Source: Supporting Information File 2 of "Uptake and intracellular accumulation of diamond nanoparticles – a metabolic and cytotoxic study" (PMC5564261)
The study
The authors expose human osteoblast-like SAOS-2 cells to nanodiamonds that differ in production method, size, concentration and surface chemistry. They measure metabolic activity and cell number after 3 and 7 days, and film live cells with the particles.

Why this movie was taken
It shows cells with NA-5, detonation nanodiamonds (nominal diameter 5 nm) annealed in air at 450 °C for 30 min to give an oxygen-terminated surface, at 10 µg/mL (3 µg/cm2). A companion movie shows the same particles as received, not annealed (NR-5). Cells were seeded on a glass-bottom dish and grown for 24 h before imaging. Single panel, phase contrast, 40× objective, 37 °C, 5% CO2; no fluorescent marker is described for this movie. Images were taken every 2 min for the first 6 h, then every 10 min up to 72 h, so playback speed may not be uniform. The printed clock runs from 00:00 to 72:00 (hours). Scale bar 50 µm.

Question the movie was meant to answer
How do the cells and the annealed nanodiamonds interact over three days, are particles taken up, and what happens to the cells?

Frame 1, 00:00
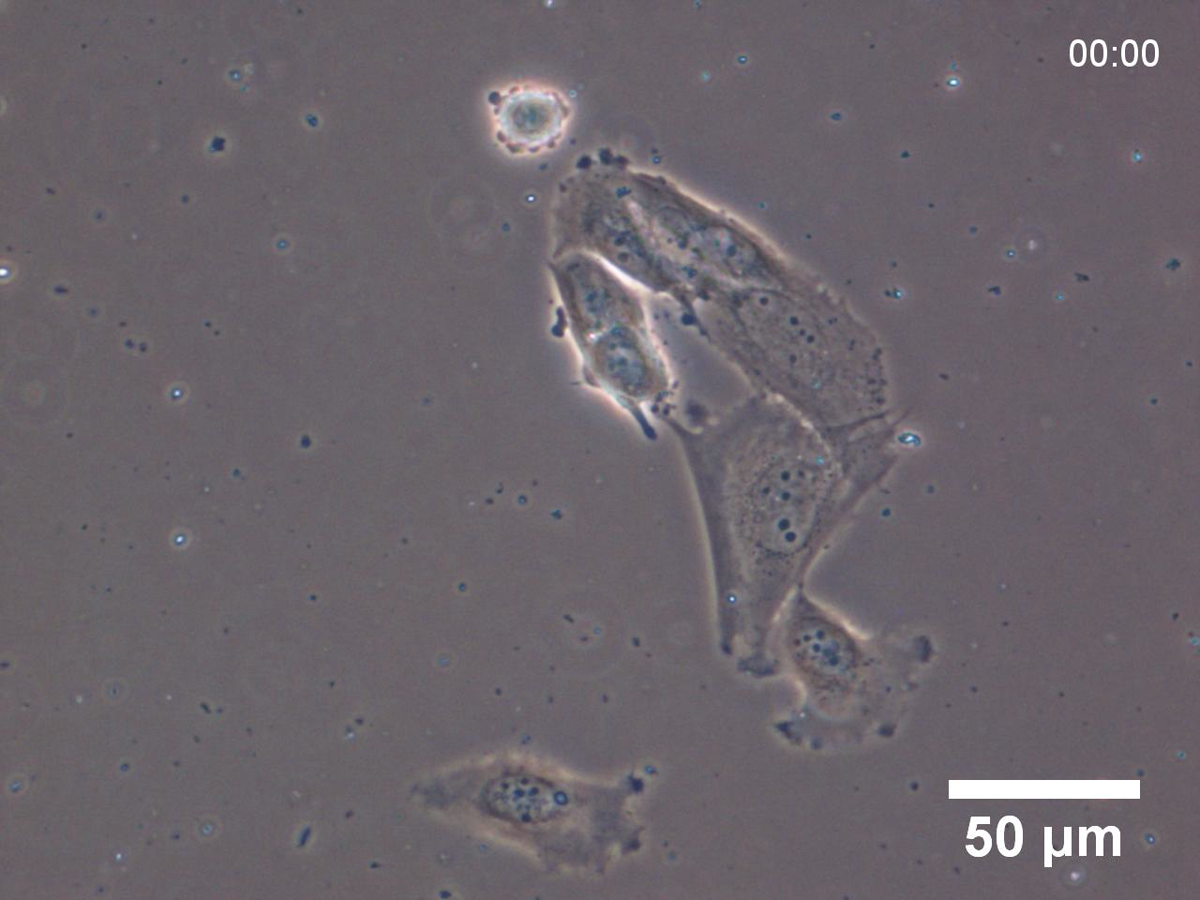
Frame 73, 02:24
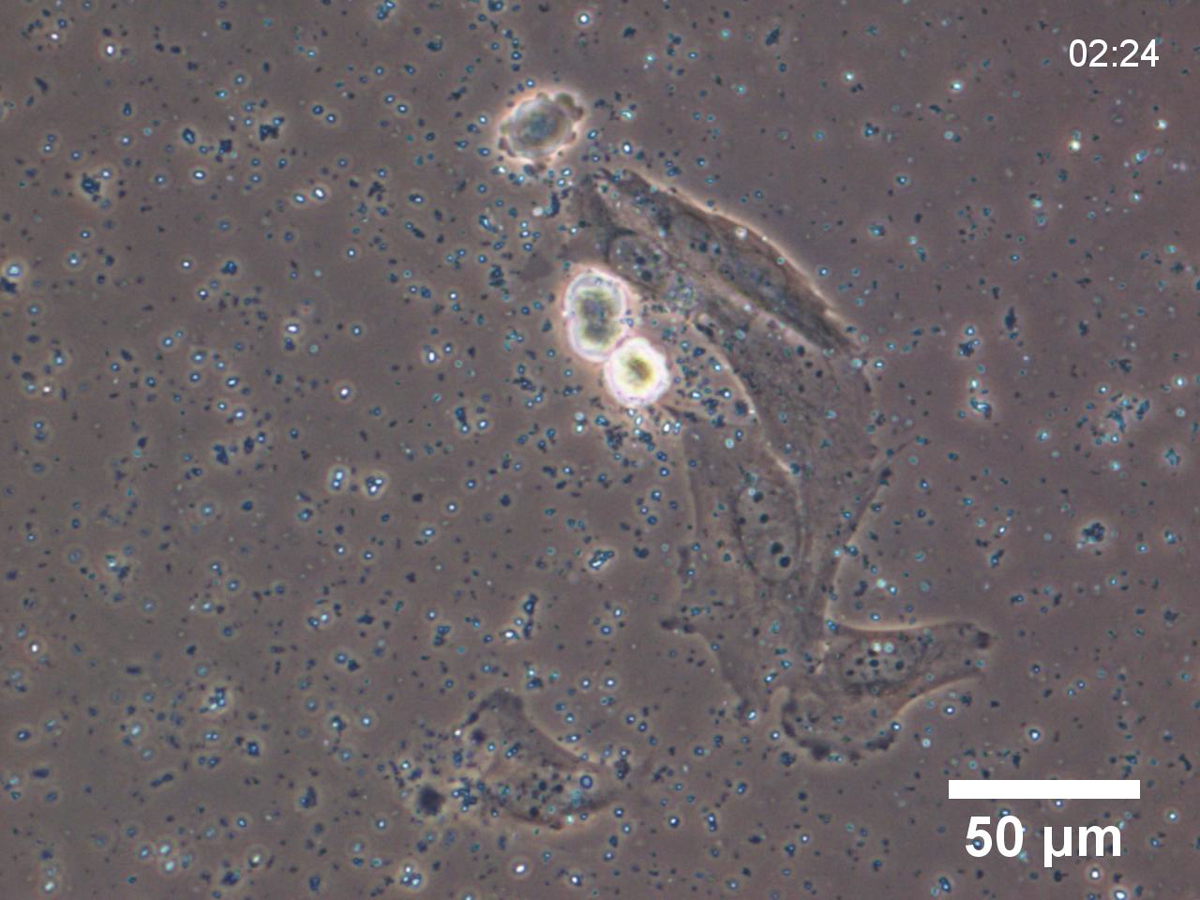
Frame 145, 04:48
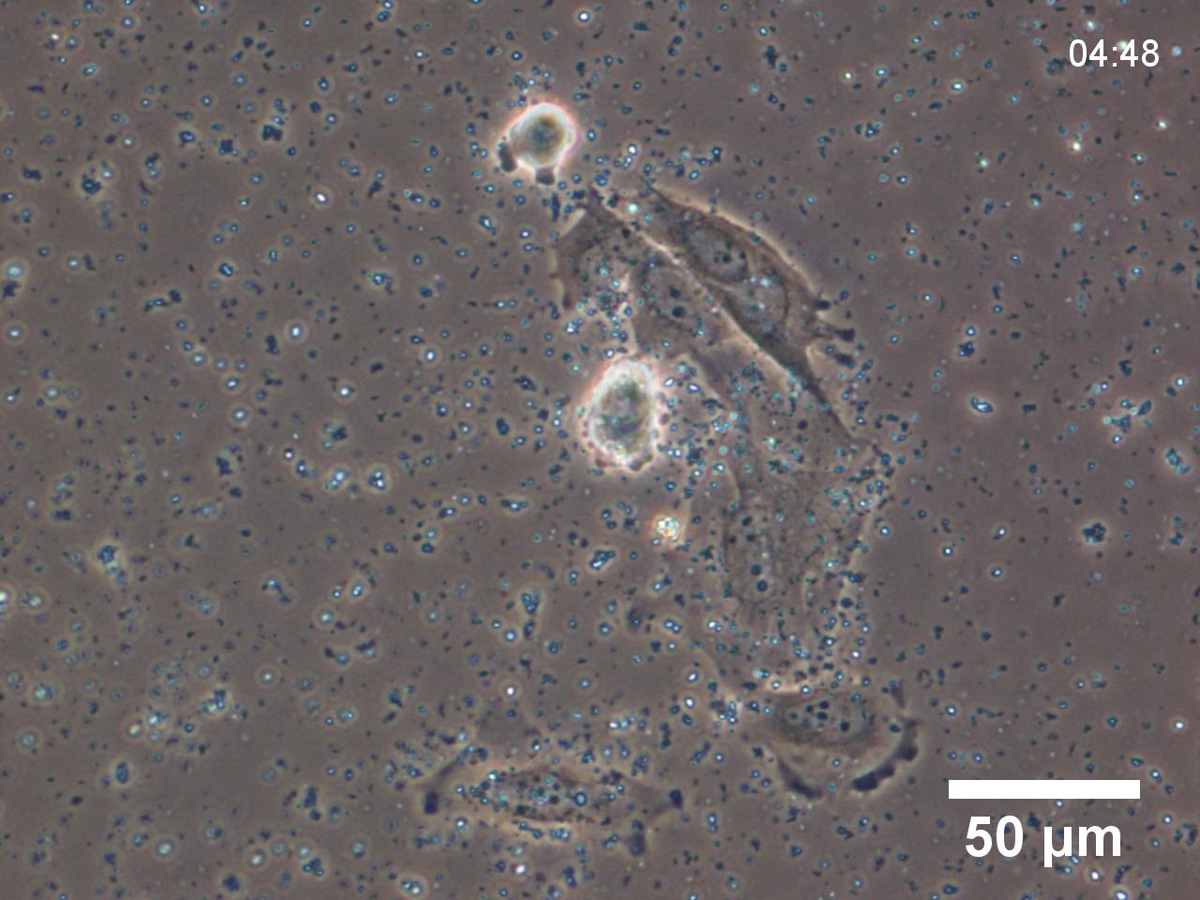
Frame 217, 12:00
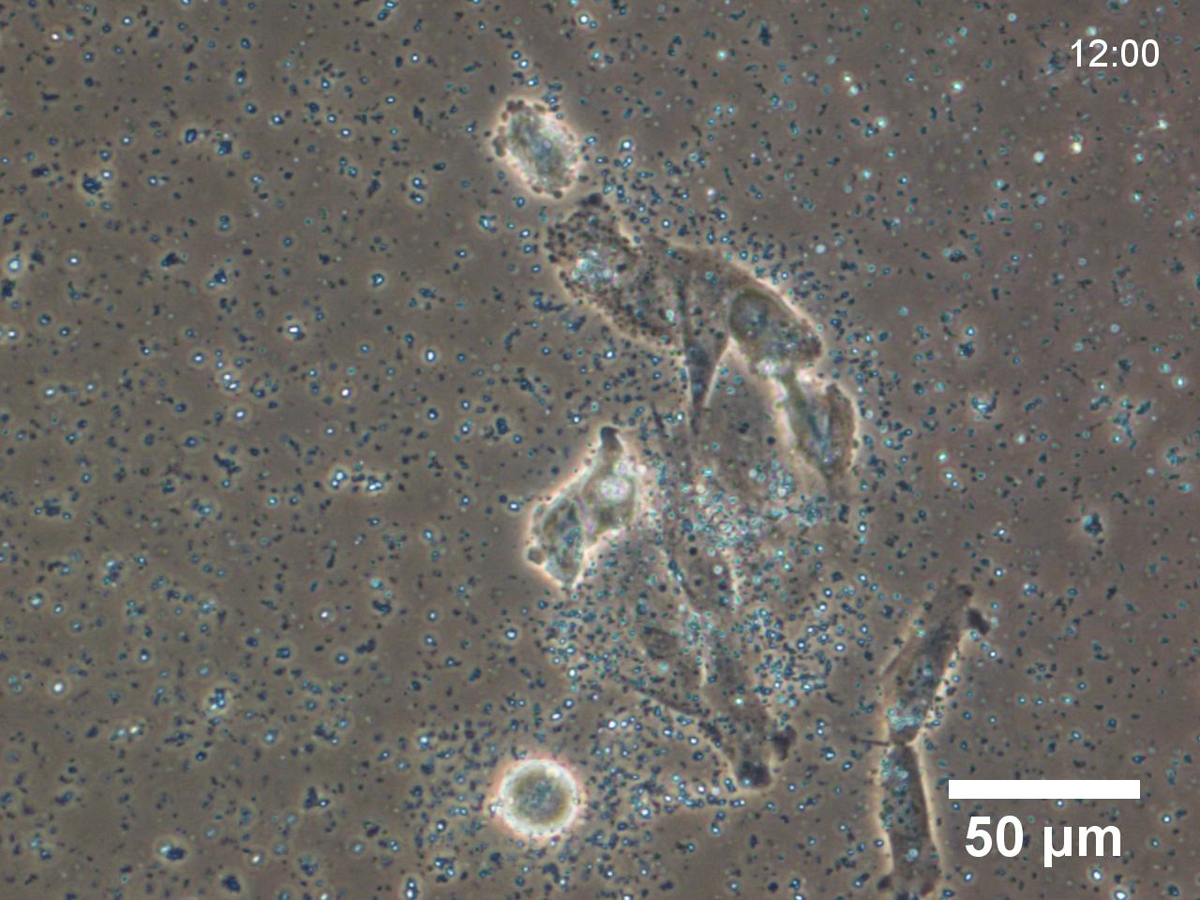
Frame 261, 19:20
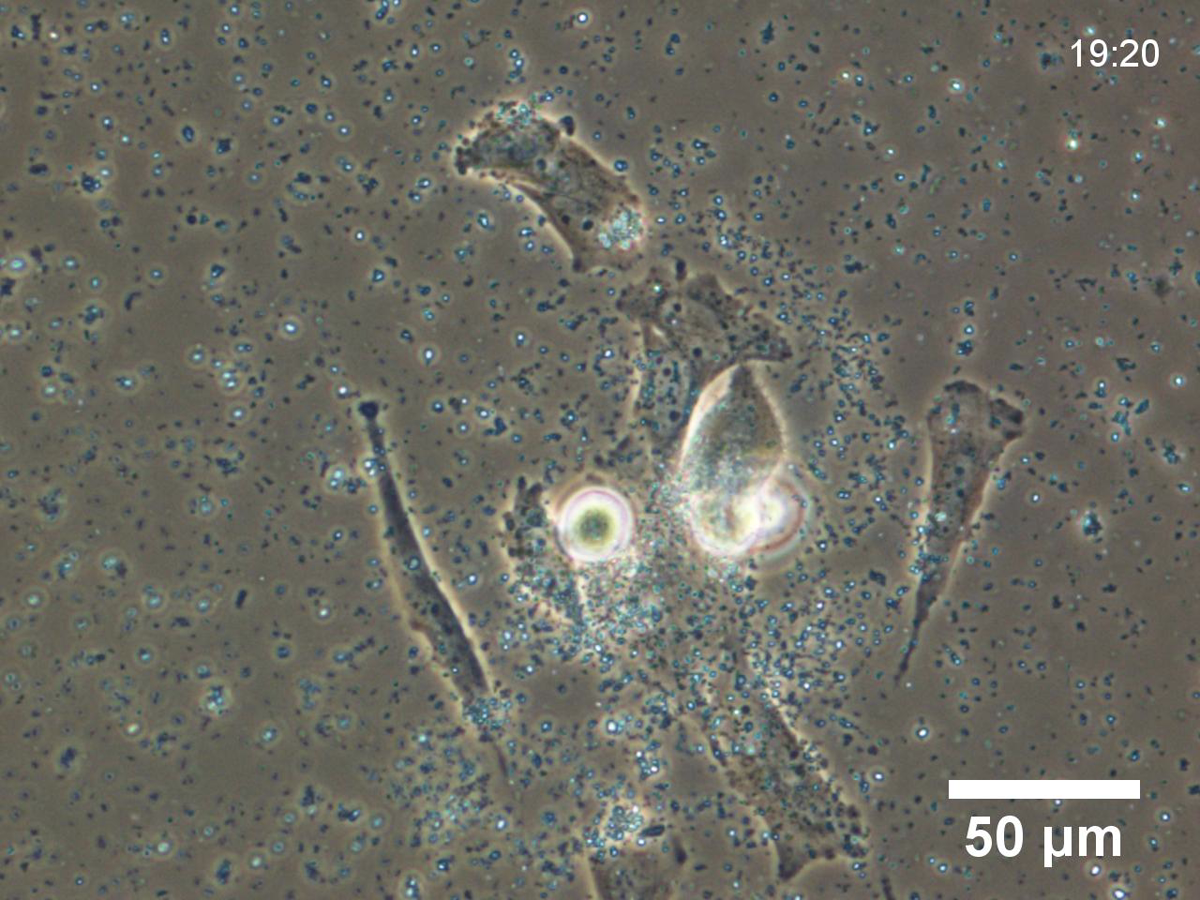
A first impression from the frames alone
Slow readhesion after mitosis may run in lineages rather than strike at random. Seen: the cell already round at 00:00 divides at 09:20 and its daughters spread only by about 16:00. The colony later at the same place again gives slow spreaders: spheres persist at 46:30-49:00 and 47:00-50:50, and the 55:50 pair is still haloed at 72:00. The left pair comes from a body that was itself unspread for about 12 h, and it then stays round about 14 h. In contrast, the lone cell (13:30), the wedge (44:10) and the lower companion (46:30) give daughters that spread within about an hour, some visibly loaded. Inference: adhesion competence (integrin level, cortical tension, ploidy) may be a heritable state in this line, largely independent of visible particle load. Crowding cannot fully explain it because the top colony sits on open glass.

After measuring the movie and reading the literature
Late flattening after division: lineage claim unsupported
In this movie some newly divided bone-tumour cells stay round for hours; the family link proposed for them does not hold up on tracking, and in 2 of 16 divisions one sister flattened promptly while the other lagged, so position may matter, but neither cause was tested.

The tests that would decide this could not be run. Mother-daughter delays need assignable mothers, and only the 09:20 one qualifies. Glass contact needs z information, and my free-glass map failed.

The contrast the first reader saw is real. The lone cell, wedge and lower companion give daughters that spread in about 10-40 min, while others stay spheres for hours. The proposed lineages do not survive tracking. The later top colony contains an immigrant, so its mothers are unknown. The 'left body' is two cells. The 47:00 sphere is partly a mother in mitosis, and the 55:50 daughters lose their spheres at about 66:00 and 67:40.

I followed both sisters in 16 divisions: 11 both prompt, 3 both slow, 2 split. In the clearest split, at about 32:10, one daughter flattens on glass within an hour while its sister remains a sphere over the colony for 12 h. That sphere then moves about 25 um across the edge and flattens. Split sisters show that a shared mother does not fix the delay. But 14 of 16 pairs agree, which a shared site or a shared inherited state would both produce.

Of 11 slow bodies, 5 flatten at a colony margin. Three go against a position rule: the two 09:20 daughters on open glass and one sphere inside the colony. Three are ambiguous. Reaching the margin is also not enough. The 32:10 sphere was at the edge 8-10 h before it spread, and the 55:50 pair waited there for 1.5-3 h. Position is therefore the leading but unproven account. That cells lie on top of neighbours is inferred from halo, focus and overlap.

In the particle-free control one division gives a spread sister and one still round after 7.5 h, with unclear final fate. Particles are not required for a split, but their effect on frequency is untested.

The source paper counts divisions and deaths and mentions agglomerates obstructing adhesion; it says nothing on respreading or lineage (Figures 3 and 5). The nearest opened paper, PMC7614879, shows one Ras-V12 daughter losing the substrate while the other respreads. What is left as new is a long, recoverable delay, clear in one division of this movie.

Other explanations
1. Heritable adhesion state (the reader's idea). Test needed: mother-daughter and cousin correlation; not runnable. For: 1 of 1 assignable mother (09:20) was unspread for 8 h and both daughters were slow; sisters agree in 14 of 16. Against: 2 of 16 divisions split, one by 12 h; the other two claimed lineages are a mixed colony and a two-cell composite. Unsupported, not disproved: about 0.12.

2. Cell-intrinsic but non-inherited weakness (poor attachment, damage). For: 09:20 on open glass, and edge spheres that still wait for hours. Against: does not predict margin flattening. About 0.18.

3. Particle load or cover. For: the paper proposes mechanical obstruction. Against: loaded daughters at 46:30 and 48:10 spread promptly; one particle-free case. Effect on frequency untested. About 0.1.

4. Mitosis or dying cells mistaken for slow spreading. True for part of the 47:00 sphere and probably of the 21:30 pair. A contributor; about 0.05 as the main cause.

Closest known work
PMC7614879 (opened in passages): in MCF10A cells, Ras-V12 gives asymmetric respreading in 37% of divisions, against 2.5% or so of controls; tilted division leaves only one daughter in contact with the substrate and that one respreads rapidly. Same: sisters can differ because of substrate contact. Different: SAOS-2, no induced Ras, no spindle or z data here, and a 12 h delay with later flattening. Left as new: the length of the delay and recovery, in 1 clear main-movie division.

PMC10104879 (opened in passages): mitotic cells reduce matrix adhesion and strengthen adhesion to neighbours; it did not follow daughters for hours.

PMC10165398 (abstract only): partial loss of adhesion triggers rounding.

PMC5564261 (opened): the source; silent on this.

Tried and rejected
- Free-glass map from frame-to-frame stability: failed. It does not separate glass from cells before about 30 h, reads near zero for cells plainly on glass, and some tracks jumped. It neither supports nor refutes the position idea.
- Automatic control tracks: mostly false, and one filter returned nothing. The control example was selected by eye.
- Binucleation of the 09:20 daughters: three later nuclei with boundaries argue against it.
- Mother-daughter correlation: not calculable with 1 assignable mother.
- My earlier wording that split sisters reverse the inherited prediction was too strong: 14 of 16 sister pairs agree.

